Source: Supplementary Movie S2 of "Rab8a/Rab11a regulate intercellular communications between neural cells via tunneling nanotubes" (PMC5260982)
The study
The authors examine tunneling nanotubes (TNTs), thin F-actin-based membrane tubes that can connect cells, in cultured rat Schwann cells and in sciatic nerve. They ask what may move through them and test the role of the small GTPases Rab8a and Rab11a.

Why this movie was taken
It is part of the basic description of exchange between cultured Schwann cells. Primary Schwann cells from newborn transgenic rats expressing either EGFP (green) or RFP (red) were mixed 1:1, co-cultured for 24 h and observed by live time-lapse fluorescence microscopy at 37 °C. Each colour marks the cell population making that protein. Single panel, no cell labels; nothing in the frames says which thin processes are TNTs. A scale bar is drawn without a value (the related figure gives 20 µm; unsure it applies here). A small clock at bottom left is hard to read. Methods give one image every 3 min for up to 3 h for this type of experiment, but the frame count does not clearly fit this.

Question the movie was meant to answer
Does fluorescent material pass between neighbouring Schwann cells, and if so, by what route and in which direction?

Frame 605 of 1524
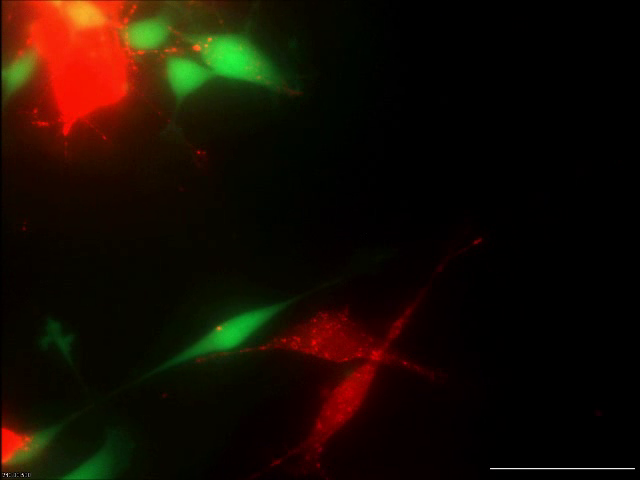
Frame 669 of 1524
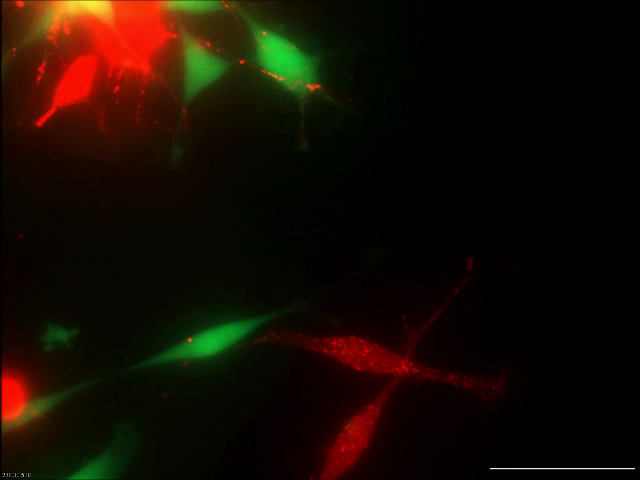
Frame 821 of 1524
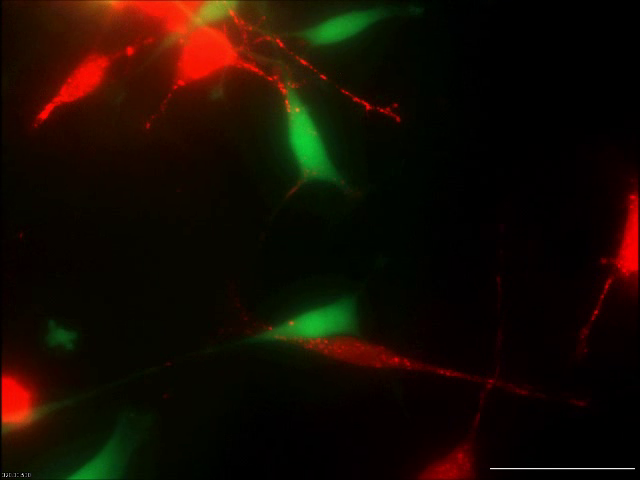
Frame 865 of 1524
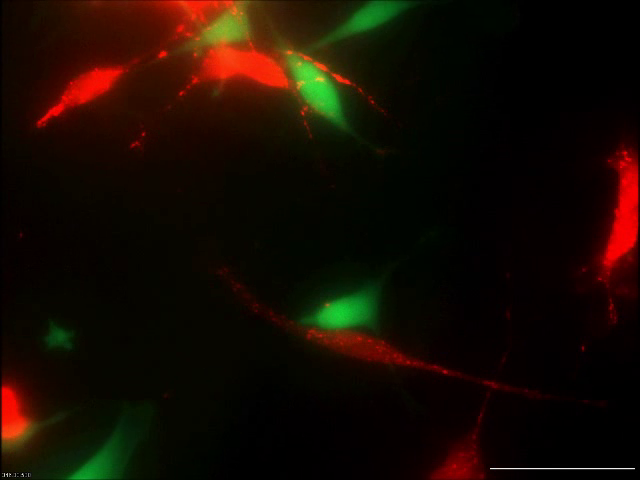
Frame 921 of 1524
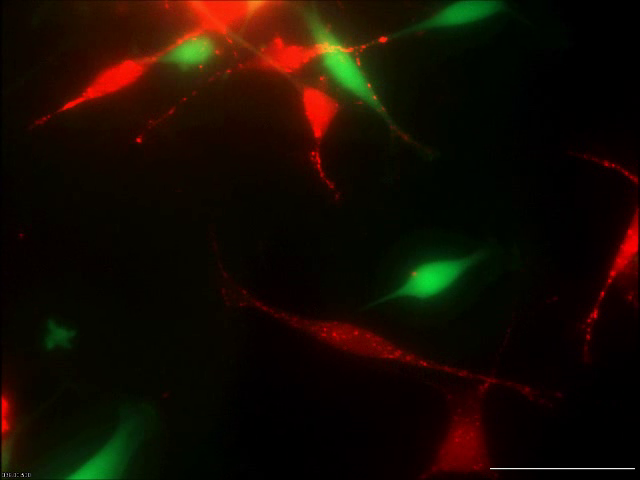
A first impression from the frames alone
Retracting RFP processes appear to leave RFP specks on the substrate that stay put for hundreds of frames. Seen: around 522-565 two long beaded RFP processes extend from the mass into open space. At 565 one shows a beaded segment separated from its base. By 605 both have withdrawn, leaving faint specks on or close to their former paths. One stays nearly fixed from about 605 to at least 1009, the other from about 605 to about 1477, though both are faint. Established: in other cells, retraction fibres can leave vesicles or migrasomes that neighbours take up. Inference: this is a tube-independent source of RFP packets, and EGFP cells crossing old tracks could collect them without touching a donor. The notes follow larger fragments but not these deposits.

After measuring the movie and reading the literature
Two withdrawing Schwann processes each left a speck
In one movie, two red Schwann cell processes each left a tiny red speck on or near their path that outlasted them, but this was rare and no green cell was seen to pick a speck up.

What cannot be shown comes first. No marker tells whether these specks are migrasomes, other vesicles or torn cytoplasm, and no EGFP cells were plated on vacated tracks, so transfer from specks is untested.

What is seen is narrow. Of 85 candidate process withdrawals whose paths stayed clear, 2 left an isolated lasting red speck. Twenty gave some residual signal; viewed singly, 18 were living processes or cell bodies. The first reader's two examples are therefore the exceptions in this movie, and an earlier crossing of one site left nothing lasting.

The left event is clear. At frame 592 a beaded process ends in a bright tip, at 595 the tip is two beads, and at 598 the shaft is gone and one bead stays. The bead moves about 20 px, then about 12 px back, before settling at 649, so it may have been tethered. It is lost abruptly after 1030 while old debris keeps its brightness, which resembles rupture or detachment.

The right speck is fainter. It lies where a process had crossed, is clear at 559 and remains at 1501. It was not there before. In 299 open-substrate windows nothing else exceeded 2.5. A debris speck present from frame 1 shows that the method follows true static objects. Averaging found no thread along the line tested for each speck.

The best reading is that varicose Schwann processes occasionally pinch off a bead on withdrawal. The proposed consequence, that green cells gather these packets, is unsupported: 0 of 2. My first measure, using bright green pixels, overstated the distance. A dim green process tip hovered as near as about 22 px above the right speck, and the speck shifted about 3 px at 661-664 while it was there. Contact was not seen, and the speck persisted. The left speck never had green within 77 px.

The passages read in the paper, and Figures 1, 2, 4 and 5, report no deposits. Figure 2b, from this movie, contains loose red specks that are not described so. The nearest known work shows the same in mesenchymal stromal cells, with markers: migrasomes form on fibres left by membrane retraction and become free when the fibres break down. What remains new is two unmarked events in rat Schwann cells. The practical value is a caution: co-culture transfer assays should include EGFP cells on RFP-vacated substrate.

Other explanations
1. Dust or camera defect: under 3% left (birth seen, object moves); about 8% right. True debris was present from frame 1.
2. Codec residue: under 2% left; about 10% right. Blocks are coarse there, but the speck lasts about 940 frames and steps 3 px.
3. Still tethered by an unseen thread: about 25% left before frame 649; about 10% after. No ridge on one straight line per speck.
4. Floating debris landing by chance on the path: about 5% left, 15% right. The low rate (2 of 85) makes chance landing harder to dismiss for the right one; the open-field null (1 spot above 2.5 in 299 windows, the speck itself) argues against it.
5. Phototoxic beading: about 25% as a contributor early. Motion is 1.3-1.6 until after frame 1050, then 0.93 and 0.47 from about 1201 and 1351. It is the leading explanation for the late larger fragments.

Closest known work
- PMC9926842 (opened for passages), nearest: live imaging of primary human MSCs shows migrasomes forming on retraction fibres left by membrane retraction of non-migrating cells or behind migrating ones; fibres later break down, leaving free, detached migrasomes. Same: material from a withdrawing membrane stays on the dish, free. Differs: MSCs, WGA and marker evidence, large counts. Left as new here: 2 unmarked events in primary rat Schwann cells.
- PMC9023195 (opened for passages): review; retraction fibres break, migrasomes are released, taken up or rupture. The abrupt loss of the left speck resembles rupture, by inference only. Microglia are discussed; no Schwann case in the passages.
- PMC11081009 (opened for passages): retraction fibres come from retracted protrusions too.
- PMC11257967 (opened for passages): protrusions as vesicle sources.
- PMC12651897 (abstract only): migrasomes in iPSC-derived astrocytes.
- Searches naming Schwann cells returned no Schwann case; titles and abstracts of open papers only.

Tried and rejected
- 'Retracting processes leave specks' as a general rule: rejected; 2 of 85.
- My first EGFP distance (40 px right, 88 px left, bright pixels only) missed dim processes. With local contrast the right distance is about 22 px and the left about 77 px.
- Uptake by EGFP cells: not seen in 0 of 2 specks.
- Static defect: rejected by persistent-spot maps.
- 'Fixed from 605' for the left: rejected; it moves until 649.
- S1 as a repeat: no usable test.
- Spot at (8,278), frames 661-841, at the image edge: not relied on.
- Late fragments after about 1246 seen to break off but not counted: culture losing motion, and outside the detector's range.

